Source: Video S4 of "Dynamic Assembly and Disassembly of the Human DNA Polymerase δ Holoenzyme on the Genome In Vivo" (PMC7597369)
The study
The authors track single molecules of DNA polymerase δ (SNAP-tagged p125 subunit) and its sliding clamp PCNA (Halo-tagged) in living human LOX melanoma cells, to study how the two bind the genome and each other.

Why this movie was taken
Videos S3 and S4 are cited together for cells co-expressing Halo-PCNA and SNAP-Pol δ Dead, a mutant without polymerase or exonuclease activity. The caption gives no details, so it is unsure which protein this single greyscale channel shows: Halo-PCNA (JF549 dye) or SNAP-Pol δ Dead (647-SiR dye). Only S phase cells, chosen by punctate PCNA, were imaged. Labelling is sparse; chromatin-bound molecules appear as sharp spots and fast-diffusing ones as blur. Both dyes photobleach under the continuous illumination. HILO illumination, one focal plane, 500 ms exposures, room temperature. The printed clock runs 0 to 297 s over 300 frames (about 1 s per frame); the methods give 0.75 Hz per channel. No scale bar.

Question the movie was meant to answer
Where in the nucleus do single labelled molecules appear, and how long does each stay?

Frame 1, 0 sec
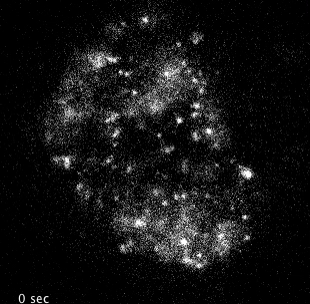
This melanoma nucleus is copying its DNA. Clamp loaders such as RFC place PCNA rings around DNA at primer ends, and Pol δ docks on PCNA to extend them, above all on the lagging strand, where each Okazaki fragment needs a new start. PCNA is a trimer and Pol δ has four subunits, of which p125 is catalytic. The mutant p125 here lacks polymerase and exonuclease activity, so the wider experiment probably asks how much binding depends on synthesis; endogenous Pol δ may still support replication. This single channel shows either PCNA or the mutant, and I cannot tell which.

At the start, many labelled molecules already seem bound to chromatin: sharp spots hold still enough over 500 ms to focus their light. They are scattered through the nucleus, many along its right margin and lower end. Hazy patches between them suggest fast-diffusing molecules, perhaps mixed with out-of-focus bound ones. The largest bright spots may be several molecules sharing a replication focus. The weakly labelled central and upper-left areas could be nucleoli, but nothing marks them.

One frame gives position, not residence time. From here, a spot's disappearance could mean release, bleaching or movement out of the focal plane.

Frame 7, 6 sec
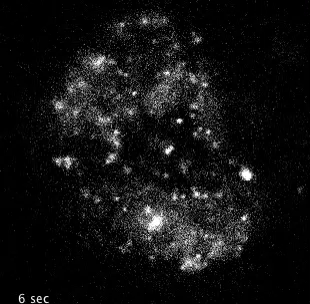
Over these six seconds, the labelled protein appears to occupy two states: a stable bound population and a mobile pool that exchanges around it. Molecules at the right margin, in the left-margin cluster and at two isolated sites in the upper half hold position throughout, as expected for protein anchored to slowly moving chromatin. The haze redistributes from one second to the next, which supports fast diffusion over fixed, out-of-focus binding.

Some sites change. One bright molecule in the lower nucleus stays until about 5 s and is gone at 6 s; release, bleaching or defocus could each explain that. A blurred signal in the dim centre sharpens over the last two seconds, so a molecule may have bound there or come into focus. An intense patch at lower left appears only at 6 s, too recent to call stable binding.

Human forks elsewhere copy roughly 1–2 kb per minute, so six seconds is about one Okazaki fragment, probably longer at room temperature. The steady sites may therefore outlast one fragment.

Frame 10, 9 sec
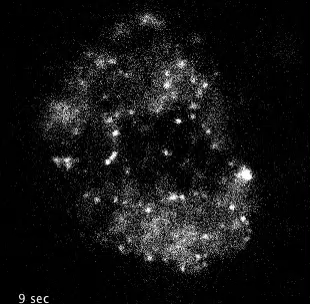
Individual labelled molecules leave while close neighbours stay bound, so turnover here looks molecule by molecule, with no sign of a whole replication region switching off. Along the lower edge of the dim centre, one pair of spots persists through 9 s while the adjacent pair fades by 8 s, which argues against a nucleus-wide focus shift. One of the two isolated upper molecules lasts until 8 s and is gone at 9 s; the other remains. Release, bleaching or local chromatin movement could explain each loss.

The intense lower patch seen at 6 s is gone by 7 s, although a smaller spot beside it persists. It was probably a brief confinement or slow passage of one or more molecules, since simultaneous bleaching of many is unlikely. The central signal stays but weakens at 9 s; if it held two molecules, one may have left.

New sharp spots at the lower right and within the upper haze are possible arrivals, still too recent to count as stable binding.

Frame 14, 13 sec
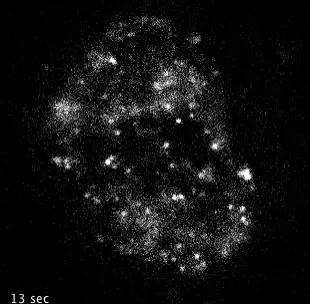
Labelled protein is now binding as well as leaving. Beside the dim centre, toward the right margin, a blurred signal at 9 s tightens into a spot by 10 s and stays bright through 13 s. A mobile molecule was probably captured there by chromatin or an existing replication complex, though entry into focus is possible.

Stable binding continues at the right margin, in the left cluster, at the remaining isolated upper site and in the pair below the dim centre, so exchange is still local. One lower-right spot dims at 10–11 s and is sharp again by 13 s, which fits movement through focus, dye blinking or rebinding; a brief disappearance therefore need not mean release.

The central signal needs a correction: after nearly fading at 12 s, it reappears slightly displaced while its neighbours hold still. It may be a locally mobile or different molecule rather than one steadily bound. Spots in the upper haze also rearrange, suggesting transient contacts there.

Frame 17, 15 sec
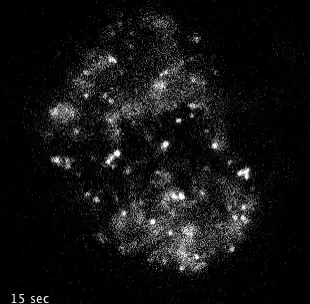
Labelled protein seems to be joining sites that are already occupied, as expected if replication complexes sit close together and recruit molecules repeatedly. At the central site, a second signal appears beside the first at 14 s, and by 15 s the two have become one bright, compact spot. This suggests two nearby molecules, although one molecule moving during the exposure could look similar. Just left of the dim centre, a long-lived spot gains a bright partner only at 15 s, too recent to call stable.

In the lower-right group, one spot weakens at 14 s and is gone at 15 s, while another appears next to the persistent neighbours. That could be loss plus a new arrival, or one molecule shifting position.

The pair below the centre and the molecule captured near 10 s stay bound, so the latter has now held for about five seconds. Haze grows in the lower nucleus, probably from mobile molecules, and two sharp spots appear within it at 15 s as possible new captures.

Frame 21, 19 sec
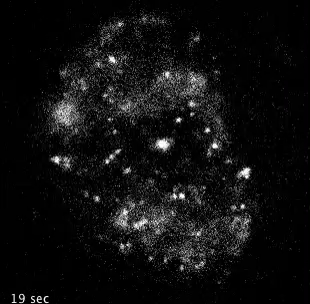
The labelled protein now separates into long-lived binding and repeated short visits. The central site, bright at 15 s, falls to a faint blur at 16–17 s, almost vanishes at 18 s, then returns at 19 s broader and brighter than before. Return makes bleaching of a single molecule an insufficient explanation. Successive molecules, or a small mobile cluster moving through focus, fit better, so my earlier reading of two molecules joining there as stable binding looks weak.

Meanwhile, the pair below the centre and the molecule captured near 10 s hold on, the latter now for about nine seconds. The partner left of the dim centre lasts through 17 s, then weakens, while the lower member of the lower-right group is lost by 18 s; release, bleaching or defocus could explain either.

A broad patch near the upper-left nuclear edge stays put while its shape changes, probably from confined or out-of-focus molecules rather than free diffusion alone.

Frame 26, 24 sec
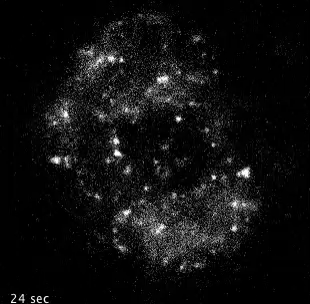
The nucleus keeps exchanging labelled protein at fixed sites: the long-lived pair below the dim centre breaks up one molecule at a time. Its right member is gone at 21 s, while the left fades but remains faintly detectable at 24 s. A new neighbour just above them lasts only from 20 to 22 s. Each loss could be release, bleaching or defocus, but the right-margin and left clusters hold, so focus has not shifted everywhere.

Binding also continues. Left of the centre, an elongated signal gains a compact bright spot at 22 s that lasts through 24 s, when a second appears above it. At the upper-left edge, the broad patch sharpens into a spot from 22 s, suggesting that confined molecules became bound or came into focus.

The central site fades by 22 s, returns at 23 s and weakens again at 24 s. This further supports repeated visits or movement through focus, though probe blinking could contribute.

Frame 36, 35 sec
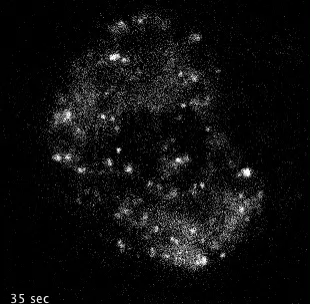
Chromatin keeps some labelled molecules bound for more than ten seconds while others beside them turn over, so binding time differs sharply between neighbouring sites. Left of the dim centre, spots line up along its border, four by 28 s. The upper ones then fade or shift, but the lower one stays from 22 s through 35 s. The upper-left molecule holds equally long, and the right-margin site persists too. A steady spot on the upper border of the dim centre, bound since 0 s, holds full signal to about 30 s, falls to roughly half over the next two or three seconds and is gone by 35 s; release, bleaching or defocus could explain it, and the intermediate level could mean more than one molecule or a slow drift out of focus.

Within the dim centre, a faint patch sharpens at 33 s and stays bright at 35 s, perhaps another capture. The mobile haze repeatedly stops at this region's edge, which fits exclusion by a nucleolus with replicating chromatin around it, though still unmarked.

In the lower nucleus, an elongated streak appears only at 28 s, probably molecules moving during the exposure rather than binding.

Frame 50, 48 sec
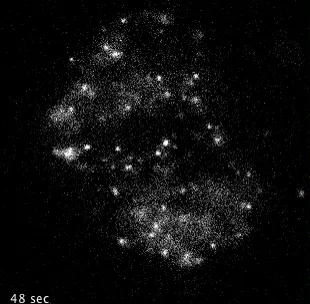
Some replication sites appear to gather several labelled molecules and then lose part of that load within seconds. The upper-left site starts elongated, becomes one compact, very bright spot by 40 s, holds to about 44 s, then drops to about half its signal by 47 s, with a second spot now beside it. Nearby bound molecules may have moved together or been joined by others, then some were lost; a passage through best focus could contribute. The left-margin pair meanwhile brightens into a larger patch that remains at 48 s, while the long-lived right-margin site loses most of its signal between about 35 and 40 s. Such opposite changes argue against uniform bleaching or a common focus shift as the whole explanation.

Lower left of the dim centre, one spot holds for all 13 seconds, fitting stable chromatin binding. The central capture seen at 33–35 s was brief: it is nearly gone at 37 s, and signals return displaced, ending as two sharp spots.

A spot lies outside the nucleus from 43 s, so sharpness alone does not prove chromatin binding.

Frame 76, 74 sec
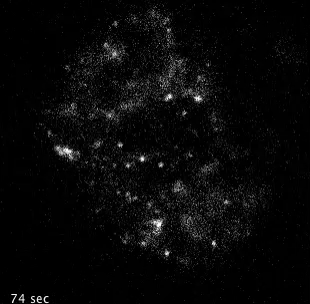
Some replication sites appear to reload with labelled molecules, while others keep a steady signal. In the lower nucleus, one site flares into a bright cluster at 52 s, shrinks to a spot by 58 s, then brightens again from about 65 s and, after dips, stays bright from 70 to 74 s, while the spot on the lower nuclear edge below it barely changes. Repeated arrivals from the mobile pool fit this better than bleaching of a fixed set, although chromatin moving through focus could contribute. The upper-left site also brightens again near 65 s before fading, so its partial loss near 47 s was not final.

The lower-edge spot and sites at the lower-left and upper-right borders of the dim centre keep signal second by second, which suggests about 26 s of binding, although rapid replacement could still be hidden. The two sharp central spots are blurred by 52 s, so they were short-lived.

Haze across the nucleus falls by about a third between 48 and 74 s. With continuous illumination this is probably bleaching of the labelled pool, so fewer visible arrivals from here on need not mean less binding.

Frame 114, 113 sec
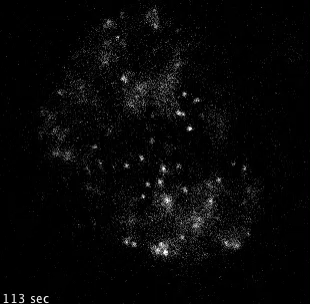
Labelled protein keeps a few chromatin sites occupied over tens of seconds while supply from the mobile pool creates new ones. Sites on the lower-left and upper-right borders of the dim centre extend their apparent occupancy to roughly 65 s. The upper-right one stays bright almost throughout, but the lower-left one sinks close to background near 107 s before brightening again by 113 s, so replacement there is quite possible. Just above the lower-left one, a neighbour fades after 94 s, is absent at 99 and 106 s, and returns at the same place for a couple of seconds at about 112–113 s. Rebinding at one complex, blinking or movement through focus could explain that.

Right of the dim centre, a molecule holds from 88 to 99 s and is gone by 106 s. The left-margin cluster stays bright through 94 s, then weakens, as expected if several molecules are released or bleach without full replacement.

The lower-edge signal is lost by 80 s, returns nearby by 88 s and becomes a cluster by 113 s. Haze rebounds only briefly after its dip at 74 s and is a third lower by 113 s, so the labelled pool keeps shrinking.

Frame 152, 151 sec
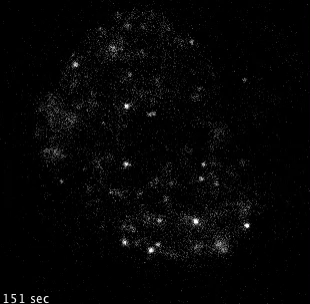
Chromatin at the lower-left border of the dim centre keeps at least one labelled molecule throughout this interval, extending its apparent occupancy to about 100 s. That is time for a dozen or so Okazaki fragments at normal fork speed, fewer at room temperature. The site doubles and brightens from about 122 to 130 s, then returns to one spot, so molecules can join it and replacement may hide behind its steady signal.

Other sites turn over faster. The lower-edge cluster is intense at 119 s and lost by 125 s, while the pair beside it stays, which suggests local loss. A bright spot at 145 and 151 s sits slightly to one side, probably a new binding position. One member of that pair is lost by 137 s. In the upper nucleus, a molecule seen from about 135 s is still bound at 151 s.

The upper-right border site does not break up at once: it dims from about 115 s, is barely detectable after 134 s and is not seen at 151 s. The nucleus as a whole now shows about a third fewer spots per second than near 113 s, and its haze is down to about a sixth of the opening level, as expected from steady bleaching.

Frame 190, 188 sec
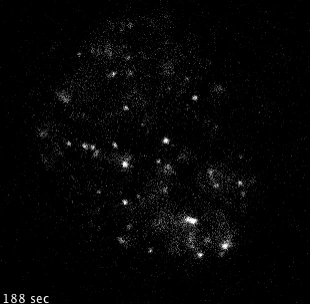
Chromatin in the lower nucleus keeps labelled protein at one site while that site gains more. It holds a single compact spot through 163 s, but from about 165 s it is an elongated doublet that lasts to 188 s, so a second molecule was probably captured close by and both stayed.

Other sites fill too. A molecule bound below the long-occupied lower-left border site by 156 s remains at 188 s, about 32 s, and the upper-nucleus molecule holds to about 50 s. The border site itself reaches roughly 140 s, though replacement could be hidden. The upper-right border site, empty at 151 s, has signal again from about 157 s and is bright by 170–188 s at essentially its old position, which fits rebinding at a retained complex or chromatin moving back into focus. Left of the dim centre, two neighbouring spots become a row of four by 182 s, as if closely spaced chromatin sites fill one by one.

A spot present from about 168 s inside the dim centre shows that any exclusion there is incomplete.

At the right margin and lower edge, binding turns over faster. Spot number and haze change little from 151 to 188 s, a plateau far below the start, so the pool lost to bleaching has not come back, but enough labelled protein remains to fill new sites.

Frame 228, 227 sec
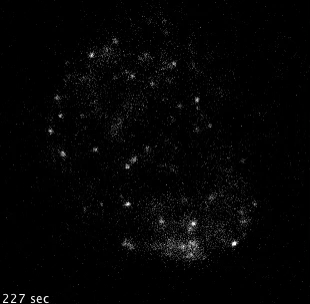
Chromatin keeps two kinds of occupied site in the lower nucleus: one changes its load repeatedly while the other stays steady. The doublet is reduced to one sharp spot by 202 s, and that spot too fades near 206 s, leaving the position empty at about 210–212 s. A bright spot appears slightly to one side at 211 s, the original position refills at about 213 s, and the two form a new double signal until one mostly fades by 227 s. Two neighbouring complexes loading in turn fit this, though blinking or chromatin moving through focus could contribute.

To its left, the molecule bound since 156 s stays detectable second by second, for about 71 s. The upper-nucleus molecule, bound since about 135 s, vanishes in one step near 201 s after some 65 s. The long-occupied border site reaches about 180 s but dims after 202 s and gains neighbours, so some of its molecules probably left or bleached. Such long occupancy fits a retained PCNA ring or serial Pol δ binding; it cannot identify the protein.

At the lower edge, intense patches at 202–208 s give way to broad haze by 227 s, suggesting confined, mobile molecules. The dim-centre spot is gone by 213 s, and the row on the left shrinks to one by 227 s, while new spots line the left margin.

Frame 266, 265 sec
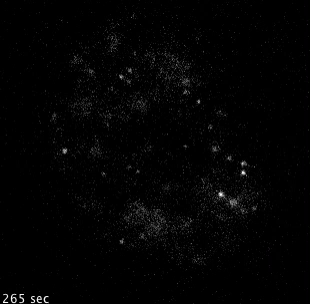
Chromatin along the right margin now holds two labelled molecules side by side, while the lower nucleus loses nearly all of its long-lived binding. One margin site brightens by 233 s, a neighbour joins just below it by 239 s, and both remain at 265 s with their spacing almost unchanged, as expected for sites on slow, coherently moving chromatin. A left-margin site also keeps its signal, as does the upper-right border site, though dimmer, so focus has not shifted everywhere.

In the lower nucleus, the variable site is double again at 239 s but empty by 245 s, and a bright cluster to its left is gone by 252 s. The molecule bound since 156 s holds for almost 100 s, disappears for about two seconds near 254 s, returns at the same place and is finally lost near 260 s. Blinking, rebinding or movement through focus could explain the gap, so even this long stay may not be one molecule.

The long-occupied border site keeps signal to about 242 s, is empty until about 255 s, then a sharp spot returns there and lasts to about 264 s. Rebinding is likelier than one continuous stay, though blinking or chromatin movement remains possible.

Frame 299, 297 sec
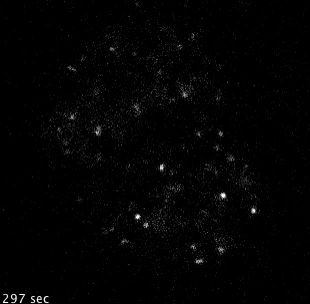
Chromatin keeps capturing labelled protein to the end, refilling the lower nucleus while other sites empty; the loss reported there at 265 s was partly temporary. The position occupied from 156 to 260 s has signal again from about 269 s until about 287 s. A site on the lower border of the dim centre is occupied from 269 to 297 s, and another near the lower-left edge has signal, sometimes faint, throughout these 32 seconds, though replacement could be hidden. The upper-right border site, in contrast, is lost near 266 s and stays empty.

A lower-right site shows why gaps matter: it flickers on and off between 265 and 275 s, then stays bright from about 276 s through 297 s. Rebinding at a retained complex is plausible, but blinking or movement through focus could do this. The right-margin pair persists to 282 s, mainly as its lower member at 287 s, and is lost by 292 s, ending about 50 s of apparent occupancy.

The labelled supply is thin but not exhausted: spots per second are about a quarter of the opening number and haze about a twentieth, yet new sites still fill. The movie supports unequal apparent binding times, but cannot separate PCNA retention from Pol δ exchange.

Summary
In S phase, PCNA rings encircle DNA at primer ends and Pol δ docks on them to extend the strands. This movie follows one of the two, PCNA or the catalytically dead Pol δ, and I cannot tell which. Labelled molecules exchange between a mobile pool, seen as haze, and chromatin-bound sites, seen as sharp spots. By 6 s some spots hold still while the haze rearranges. From 9 to 24 s molecules appear and vanish singly beside steady neighbours. Several sites gather signal and lose part of it again, including one at upper left near 40 s and one in the lower nucleus at 52–74 s. A site on the lower-left border of the dim centre keeps signal to about 242 s, nearly fading near 107 s, is empty until about 255 s, returns to about 264 s and is empty at the end. One on the upper-right border is occupied from before 48 s to about 266 s, except for dimming after 115 s and a gap near 151–154 s. Haze falls steadily to about a third of its opening level by 80 s, a sixth by 151 s and a twentieth by 297 s, apart from a plateau at about 151–188 s; spots per second fall to about a quarter. Video S3, almost certainly the other channel of this nucleus, fades too, so bleaching probably thins the labelled pool, yet new binding continues to the end.

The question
The movie answers this partly. Molecules appear across most of the nucleus, often near its edge and around the dim centre, and less often inside that centre (15 and 48 s). Spots in this movie and Video S3 fall on the same places far more than chance alignment would give, so many of these sites are probably visited by both PCNA and Pol δ. Apparent stays range from a second or two (the neighbour at 20–22 s) to more than ten seconds (the site left of the centre, 22–35 s), about 50 s (right-margin pair, about 235–287 s), 65 s (upper nucleus, 135–201 s) or almost 100 s (lower nucleus, 156–254 s). True residence times are not measured, because release, bleaching, blinking and defocus all end a spot, and quick replacement can prolong one. Long-lasting spots are commoner here than in Video S3, but the noise and dyes differ, so the times cannot be assigned to PCNA or Pol δ.

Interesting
First, some locations are used again and again. The lower nucleus site of 156–260 s refills at 269–287 s, the upper-right border site refills after 154 s, and the lower-left border site after 255 s. Clustered replication complexes may reload repeatedly. I am moderately sure of the recurrence but unsure of its cause. Continuous tracking against a chromatin marker, with a dye-blinking control in fixed cells, would test it.

Second, the dim centre stays poor in haze throughout, at about a fifth or less of neighbouring regions, with bound sites around it and occasional spots within. It may be a nucleolus ringed by replicating chromatin, the inner spots being rDNA replication or molecules above or below it. The other channel is much less depleted there, so if this is a nucleolus it may admit one of the two proteins more readily. The dimness is clear; its identity is a guess. A nucleolar marker and z-stacks would test this.

Third, a few sites flare as if several molecules arrive together, then lose about half their signal or more within seconds (upper left, about 40–47 s; lower nucleus, 52–58 s). This could be cooperative loading, or chromatin crossing focus. My confidence is low. Three-dimensional tracking of both proteins, plus PCNA-binding mutants, could separate these.

